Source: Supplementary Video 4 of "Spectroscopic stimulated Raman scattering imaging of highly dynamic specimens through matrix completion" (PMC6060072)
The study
The authors build a label-free stimulated Raman scattering (SRS) microscope that measures only part of the pixels in a spectroscopic image stack, along a 3D triangular Lissajous path (x, y and Raman shift scanned together), and computes chemical maps from them. They test it on microbeads and living fungi.

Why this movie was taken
It shows the raw, unreconstructed stack from living Candida albicans in liquid (PBS in the methods and legend, growth medium in the text). There is one greyscale panel; brightness is SRS signal and unmeasured pixels have no data. The labels Frame 00 to 49 are the 50 spectral frames (a window of about 200 cm−1 that includes 2920 cm−1), not a time series; the direction of the spectral sweep is not stated. The stack is 200 × 200 × 50 pixels, about 20% sampled, with 2 µs per pixel and 0.8 s in total. The scale bar is probably 10 µm, as in the related figure.

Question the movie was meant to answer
What do the raw sampled data look like in each spectral frame, and how do the sampled positions and the signal compare between frames?

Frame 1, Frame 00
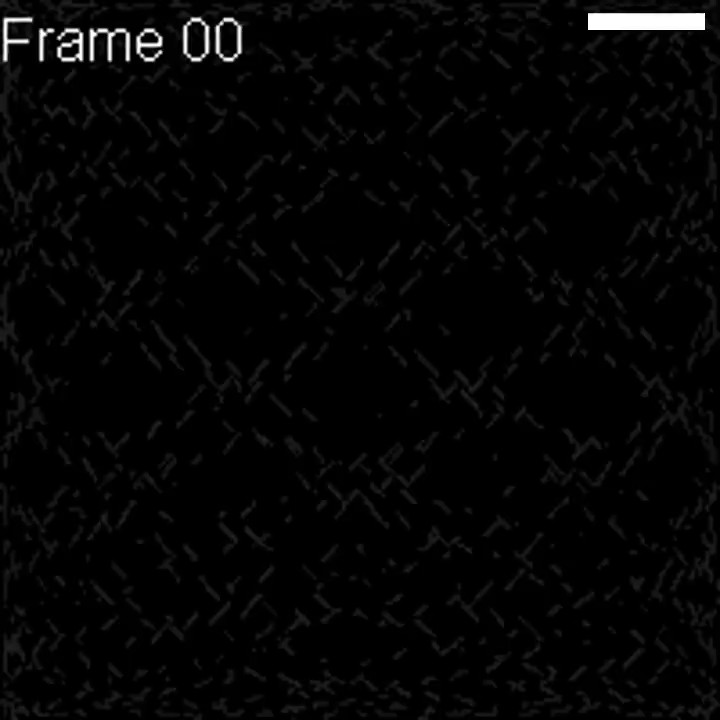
Candida albicans is a fungus that grows as budding yeast or as filaments. Each cell has a wall of glucans, mannoproteins and chitin around a membrane-bound, protein-rich cytoplasm, and neutral lipid is stored in droplets. All of these are rich in C–H bonds, so the cells need no label: when the difference between the two laser frequencies matches a C–H vibration, the bonds give SRS signal. In other work, lipid CH2 stretching is read near 2851 cm−1 and protein CH3 near 2930 cm−1 [PMC9244870], while water adds only a weak, broad background there. Living cells suspended in liquid can drift, so their chemistry has to be read quickly, here in 0.8 s. The frames step through Raman shift, so any brightening will report bond resonance, not growth or metabolism.

In this first spectral frame the fungi cannot be made out by eye. Measured points that fall on cells average only about a fifth above those between them, so no wall, cytoplasm or droplet stands out, probably because this end of the window lies off the main C–H resonance and leaves mostly background. So small an excess could even be optical, from light lost at cell borders. The short diagonal strokes are pieces of the scan path, crowded at the field margins, and the dark diamonds between them are largely unmeasured, so neither should be read as hyphae, cells or vacuoles.

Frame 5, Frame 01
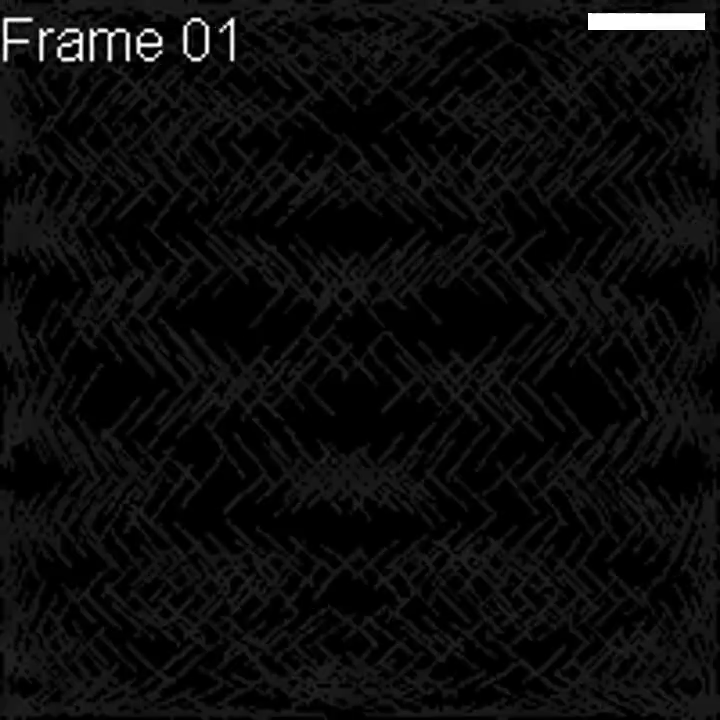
The *Candida* cells still cannot be picked out by eye, and nothing here indicates a change in the fungi themselves. Many more positions are measured than in Frame 00, yet each remains about as faint, so the fuller look comes from sampling and not from more lipid or protein. The denser clusters, including the patch near mid-field, are mirrored across the field as a scan path would be; randomly settled yeast or hyphae would not be.

The cells are not wholly silent, though. Averaged over many points, tracks that cross cells are about 20% brighter than tracks through the medium, too little to draw a wall or droplet against the scan pattern. Their C–H bonds are therefore probably driven only weakly, on the skirt of their band, with part of the difference perhaps from light lost at cell borders. If the window is divided evenly, one frame is only about 4 cm−1, while C–H bands in cells are generally tens of cm−1 wide, so little change in their signal is expected over one step.

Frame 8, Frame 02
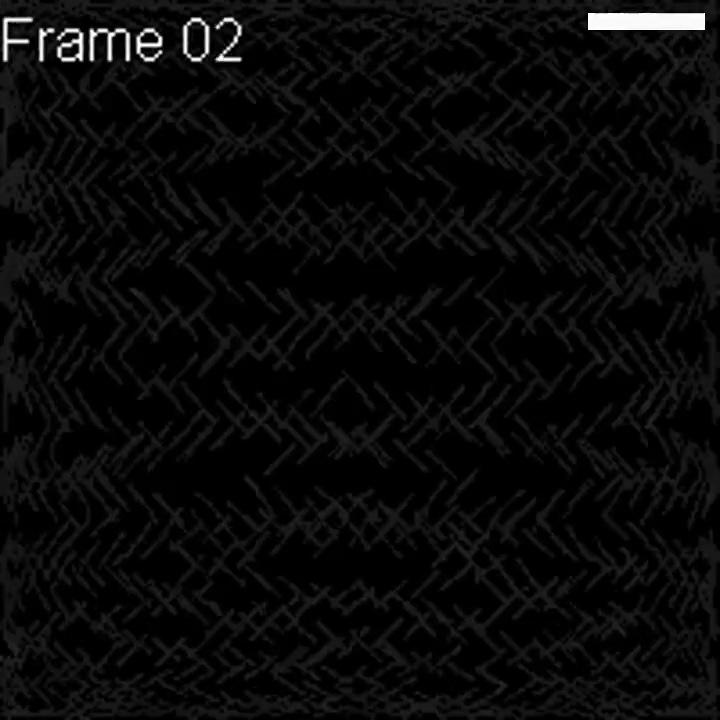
The *Candida* cells still show no contrast that the eye can separate from the scan pattern, and the measured points stay about as faint as in Frame 01. Points on cells remain about 20% above the medium on average, so their protein and lipid bonds are probably still off the main resonance after another small spectral step.

The dense mid-field patch in Frame 01 has broken up here, replaced by sparser crossings in new places. That supports reading it as overlapping scan passes: a yeast cell or hypha would hold its position while its brightness changed with Raman shift. Drift is an unlikely alternative, because the scan sweeps all three axes together, so neighbouring spectral frames are probably gathered throughout the same 0.8 s. Growth is excluded too, since *C. albicans* takes an hour or more to divide in other work. The wider gaps at mid-field are unmeasured positions, and parts of cells lie in them unseen.

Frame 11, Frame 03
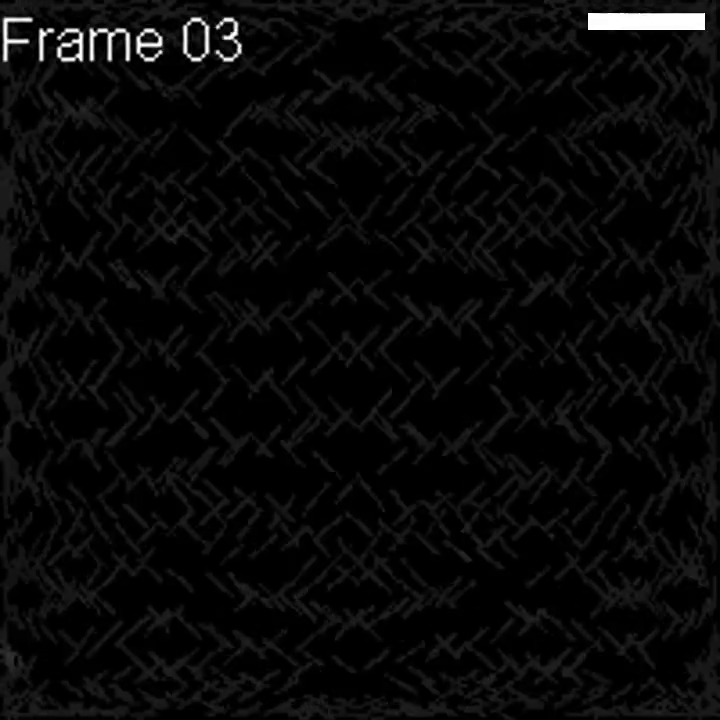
The *Candida* cells remain hard to tell from the medium by eye, so their protein and lipid C–H bonds are probably still driven weakly after this further spectral step. The scan tracks now spread more evenly through the middle of the field, and most measured points have not brightened; those on cells average about a quarter above the medium.

The gaps between tracks offer a useful test. If the bar is 10 µm, none would hold a circle wider than about 4 µm, less than a typical *C. albicans* yeast, although some run for more than 10 µm as narrow slits. A whole yeast could therefore hardly escape being crossed, and a hypha, often tens of µm long, would usually cross several tracks. Missed cells are thus not the reason for the blank field, which favours weak resonance. A slightly brighter patch low on one side margin is the exception. It is faint and near the crowded scan edge, so it needs to recur in place before being called part of a cell.

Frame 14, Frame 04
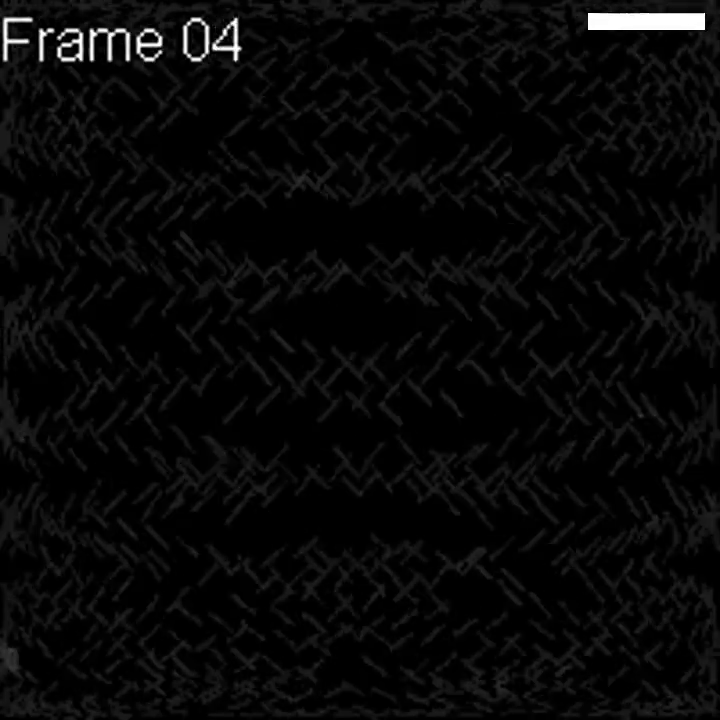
Lipid-rich material may be the first part of the sample to rise above the rest: the faint margin patch noted in Frame 03 recurs in the same place, slightly brighter. Scan crowding alone should give a partner on the opposite margin, and none is evident, so a C–H-rich object is now more plausible. If the bar is 10 µm, the patch is about 1.5 × 3 µm, small for a whole *C. albicans* yeast, so it could be a cell cut by the field edge, a droplet inside one, or debris. It is not quite alone: a short stretch of track well inside the opposite side of the field is about as bright, again with no mirrored partner.

Elsewhere the *Candida* cells give only a faint average excess over the medium, which fits weak resonance. The unmeasured gaps have merged into bands, some about 30 µm long and up to nearly 6 µm wide, so a filament or a small yeast lying along such a band could escape this frame entirely.

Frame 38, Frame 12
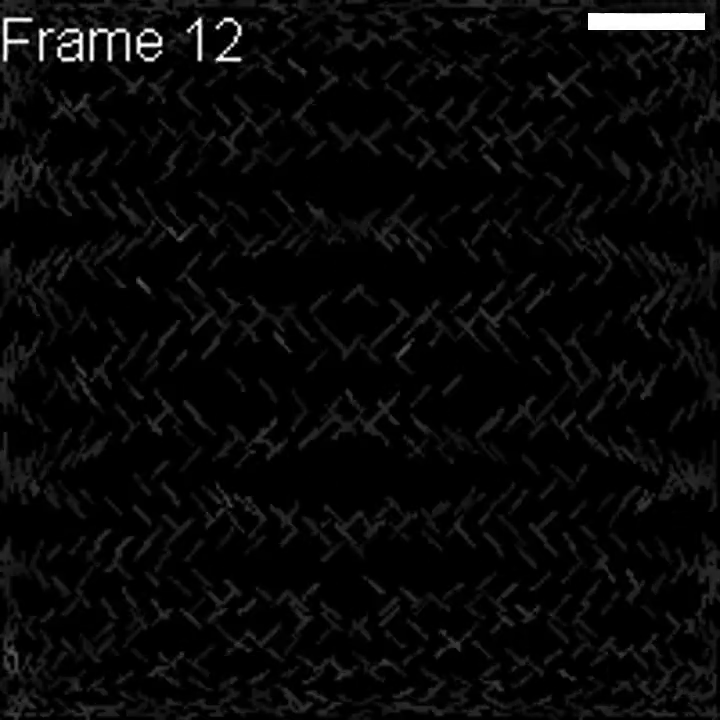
The *Candida* cells begin to separate from the medium as eight more spectral steps, about 32 cm−1 if evenly spaced, drive their C–H bonds more strongly. Tracks crossing cell bodies have brightened by about 40%, while those through the medium have not, so cells now average nearly twice the medium signal. When these frames are taken together, rounded yeast-sized patches cover most of the field, so much of what looks like background track is already cytoplasm.

Compact sites lead this rise: short stretches of some tracks outshine their neighbours without mirrored partners. Three recur in place in the mid-height region toward the side bearing the margin spot. Two lie about 5 µm apart, and no outline yet shows whether they share a yeast. At 1–2 µm they are probably lipid droplets. Their excess over the cytoplasm was greatest around Frames 06–09, before the cell bodies caught up. In other cells, droplets have a =C–H band near 3015 cm−1 from unsaturated lipid [PMC9244870], which could explain the early lead if this is the high-shift end.

The margin spot persists and is brighter, favouring a real object over an edge artefact. Its hollow centre is probably unmeasured, not a vacuole ringed by cytoplasm.

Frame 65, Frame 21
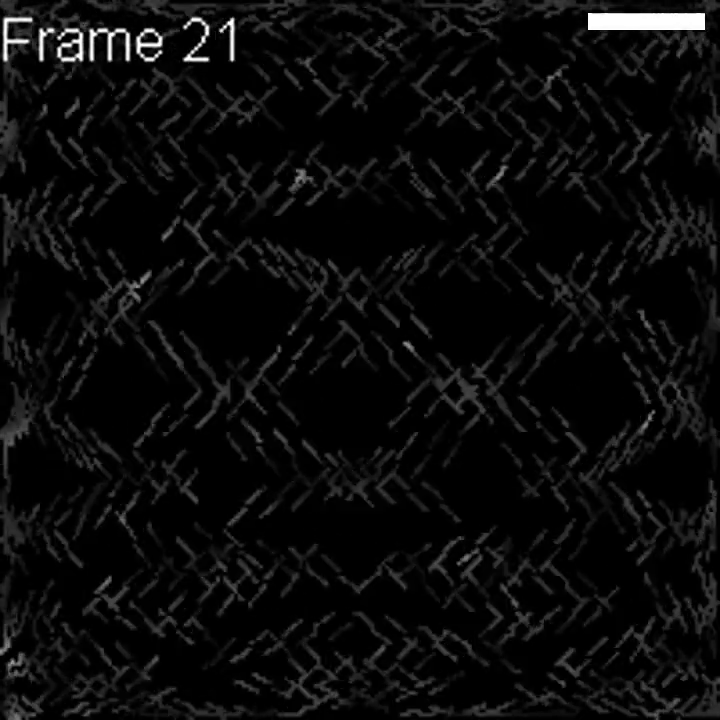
The *Candida* sample now shows what it is: yeast cells packed almost side by side. After about 36 cm⁻¹ more of the sweep, if the steps are even, C–H bonds throughout the cytoplasm are driven strongly. Each frame samples only strips of each cell, but the frames since Frame 12 together trace round to oval bodies, roughly 5–8 µm across if the bar is 10 µm, separated by narrow darker lanes of medium. Some have a dimmer interior, probably a water-rich vacuole.

The widespread brightening of tracks is therefore mostly cytoplasm and not background: points on cells rise by about 40% to some three times the medium, while the medium itself dims slightly. The brighter compact sites sit inside cells. The two from Frame 12 about 5 µm apart lie in two neighbouring yeasts, and another, about 17 µm from the nearer of these along a diagonal, is in a third cell, so they do not mark one filament. They gain more than the cytoplasm does, as lipid droplets would.

The margin object is brighter too. A dimmer, cell-sized body adjoins it on the inner side, which favours a lipid-rich inclusion at the edge of a yeast over a whole cell.

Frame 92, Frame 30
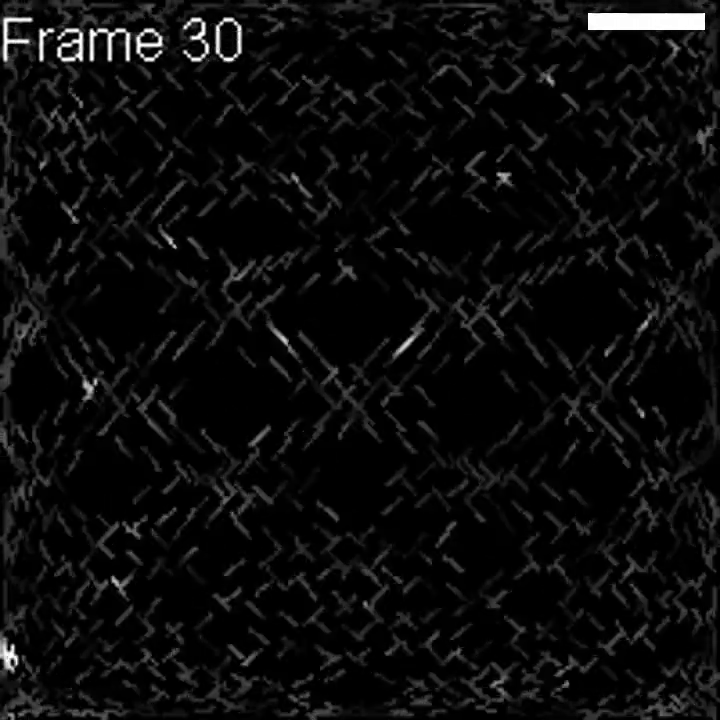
The *Candida* C–H bonds are now near their strongest drive. Cytoplasm crested around Frames 26–28 and stays close to that level, nearly four times the medium, while the medium has kept dimming. The compact sites have gained about a third since Frame 21, much more than the cytoplasm's tenth, so the sharp local spots reflect droplets pulling ahead of the cell bodies around them. In other work, hyperspectral SRS of *C. albicans* found that many cells hold one large lipid droplet [PMC13191723], which fits these sites in number, size and place.

The margin object is the strongest source, saturating the display over about 1.5 × 2.5 µm against the field edge. The frames since Frame 21 show the paler body of a yeast beside it, with a dim centre that is probably vacuole, so it is best read as a very large droplet or cluster at that cell's edge. Two sites about 10 µm apart near mid-field lie in separate cells. Tracks next to such sites look ordinary because they cross cytoplasm, so each yeast extends well beyond its bright spot even where one frame shows only a few strokes of it.

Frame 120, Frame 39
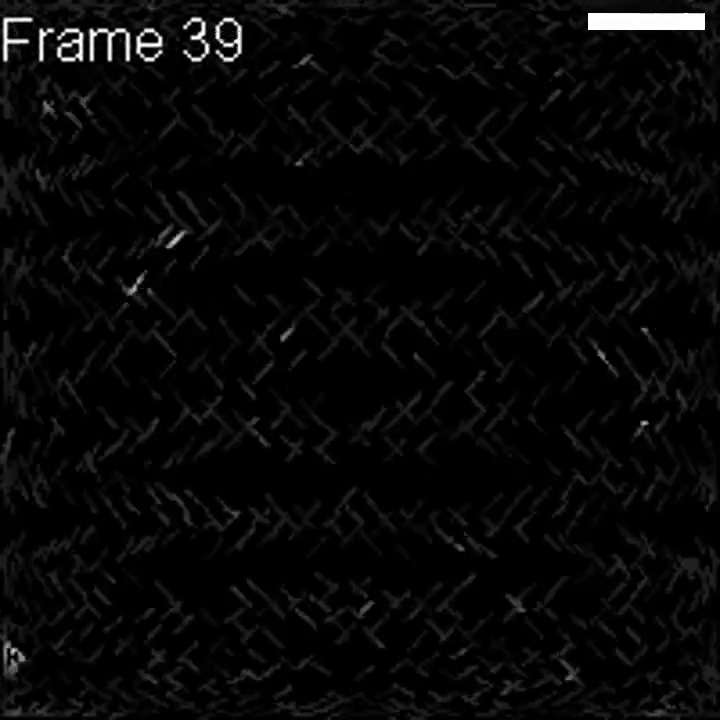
The *Candida* C–H bonds are past their strongest drive, and cytoplasm is fading faster than stored lipid. After about 36 cm⁻¹ more of the sweep, if steps are even, tracks across cell bodies have lost nearly half their signal while droplets have lost about a third, so droplets now stand about 2.7 times above the cytoplasm, up from two. The loss reflects Raman shift, not lost protein or lipid.

This order suggests a direction. In other cells, protein is read near 2930 cm−1 and droplets stay bright near 2851 cm−1 [PMC9244870], so the sweep is probably moving from the protein CH3 side toward lipid CH2, that is, toward lower shift. The medium never brightened with the cells; it has only dimmed, which fits leaving water's O–H tail, though weaker laser overlap toward this end could do the same.

The two sites about 5 µm apart remain in place, each in its own yeast. The margin object has dropped out of saturation, and its sampled parts reach slightly farther into the field, showing more of the same body, not growth; its dark interior is again best read as missing data.

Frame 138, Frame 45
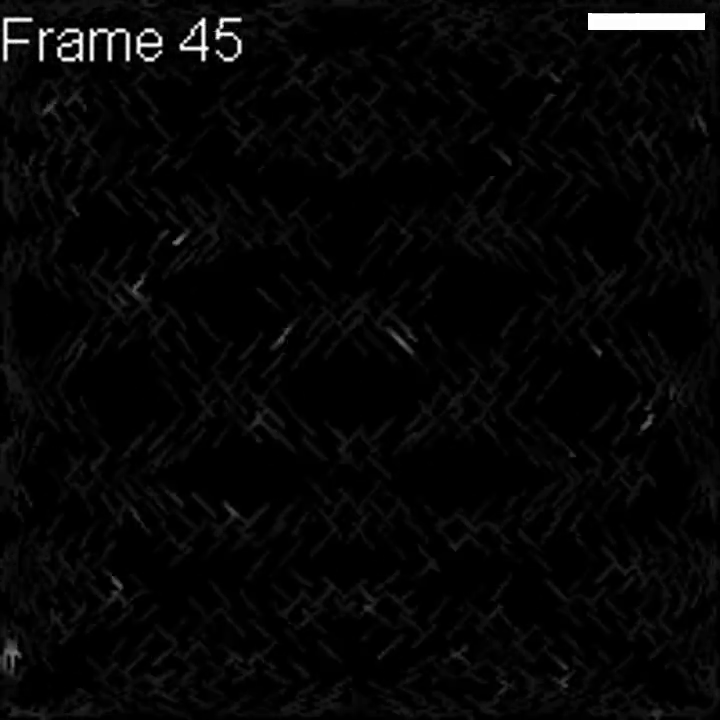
The *Candida* cytoplasm is sinking toward the level of the medium after about 24 cm⁻¹ more of the sweep, if steps are even, while the lipid droplets remain distinct. Points on cell bodies are now about twice the medium and droplets about six times it, so what the eye still finds in this frame is almost entirely stored lipid. The margin object is dimmer than in Frame 39 but holds its position and rough extent, as a large droplet at the edge of a yeast should. Medium tracks have dimmed too, so weakening laser overlap probably contributes, and no loss of protein or lipid is implied.

Contrast was barely detectable at the other end of the window but persists here, and the asymmetry belongs mainly to the droplets. That favours a lipid CH2 shoulder at this end, with the sweep running toward lower shift, though no calibrated axis confirms it.

The two mid-field sites about 10 µm apart, and the pair about 5 µm apart, recur in place, each inside its own cell. Intermediate signal between the closer pair comes from the cytoplasm of the two abutting yeasts and does not join the droplets.

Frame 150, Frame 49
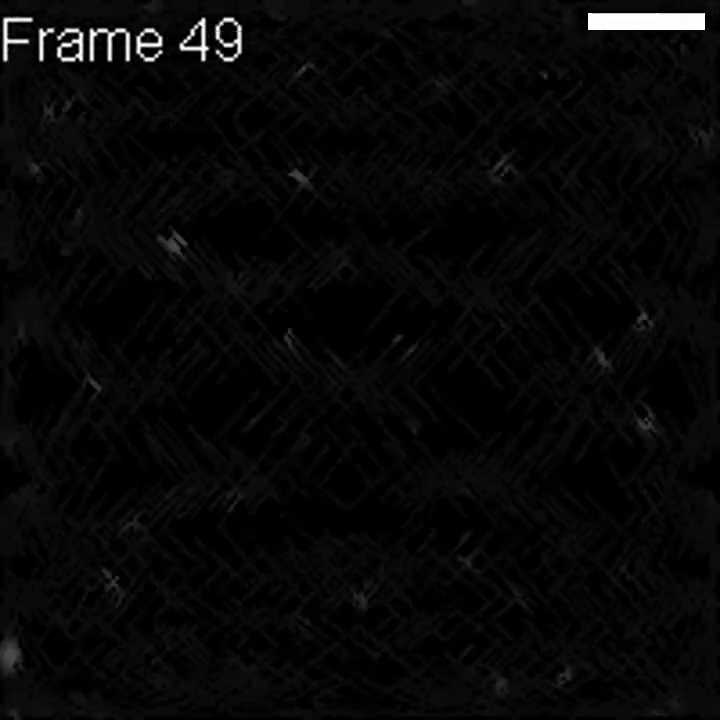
The *Candida* lipid droplets are nearly all that remains visible at this end of the window. After about 16 cm⁻¹ more of the sweep, if steps are even, cytoplasm has fallen to within about 40% of the medium while droplets still stand about 4.5 times above it. Cytoplasm fading away beneath its droplets is what protein CH3 giving way to lipid CH2 would produce, so the sweep probably ends near the lipid band; it is not a loss of protein or lipid.

Denser sampling shows the droplets better than the stronger signal did. The margin object is continuous, about 2 × 3 µm and cut by the border, so its earlier dark slots were indeed missing data, not vacuoles. About two dozen compact sites, most 1.5–2 µm wide, lie scattered and unmirrored across the field, holding position as tracks change. The faint tracks between them, including those between the two mid-field sites and between the closer pair, are mostly cytoplasm that has dropped out of resonance and only partly medium. The sites are therefore small for yeasts because they are inclusions within them: the cells still fill the field but no longer show.

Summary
*Candida* cells carry their own contrast: C–H bonds in wall, protein and lipid give SRS signal when the laser difference frequency matches their vibration. The frames step through Raman shift within one 0.8 s acquisition, so brightness changes report resonance, not growth or metabolism.

The field is packed with yeast, roughly 5–8 µm across if the bar is 10 µm, though no single frame outlines one. In Frames 00–02 points on cells average only about a fifth above the medium, too little to see. Compact sites, probably lipid droplets, emerge from Frames 03–04 and lead the rise until about Frame 09. Cytoplasm then brightens across the field, crests around Frames 26–28 at nearly four times the medium, and fades. Droplets crest slightly later, around Frames 29–30, and fade more slowly, so Frame 49 shows little else. The medium never brightens; it slowly dims. The margin object is probably a large droplet or cluster at the edge of a yeast. Combining frames shows cell outlines, dim vacuole-like interiors and one elongated cell about 20 µm long.

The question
The movie answers this clearly for raw appearance, and the biology emerges once frames are combined. Each frame holds broken diagonal tracks separated by unmeasured gaps. Their positions change strongly: Frame 00 is sparse, Frame 03 covers the field more evenly, Frames 12 and 39 leave long empty bands, and Frame 49 is densely sampled. Cells and droplets keep their positions as the tracks move across them. Because each frame misses different places, the set together covers nearly every cell, which is what lets the authors' computation fill the gaps; their reconstructed movie of the same cells shows the same yeasts, vacuoles and droplets. Signal is weakest contrasted in Frames 00–02, strongest near Frames 26–30, and confined mainly to droplets by Frame 49. Without a calibrated Raman axis, lipid and protein can be inferred from the order of the changes but not proven.

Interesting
First, many yeasts hold one conspicuous spot 1.5–2 µm wide, while others show none. Other SRS work found a large single lipid droplet in many *C. albicans* cells [PMC13191723], so lipid droplets are likely; confidence is high for their place inside cells and moderate to high for lipid. The difference between neighbours could reflect age or nutrition, or simply focal plane. A neutral-lipid dye with a focal series would test this.

Second, droplets lead early, cytoplasm crests next and droplets outlast it. A sweep from high to low shift, passing unsaturated =C–H, then protein CH3, then lipid CH2, would give this order. Confidence is moderate. A calibrated axis, normalised to laser overlap and compared with lipid and protein standards, would settle it.

Third, the small excess over cells in Frames 00–02 may not be C–H at all. In the reconstructed movie, vacuoles there are nearly as bright as cytoplasm and cell borders are dark, which points to water signal and light lost at cell edges. Confidence is low. Imaging in heavy water or an index-matched medium would separate these.

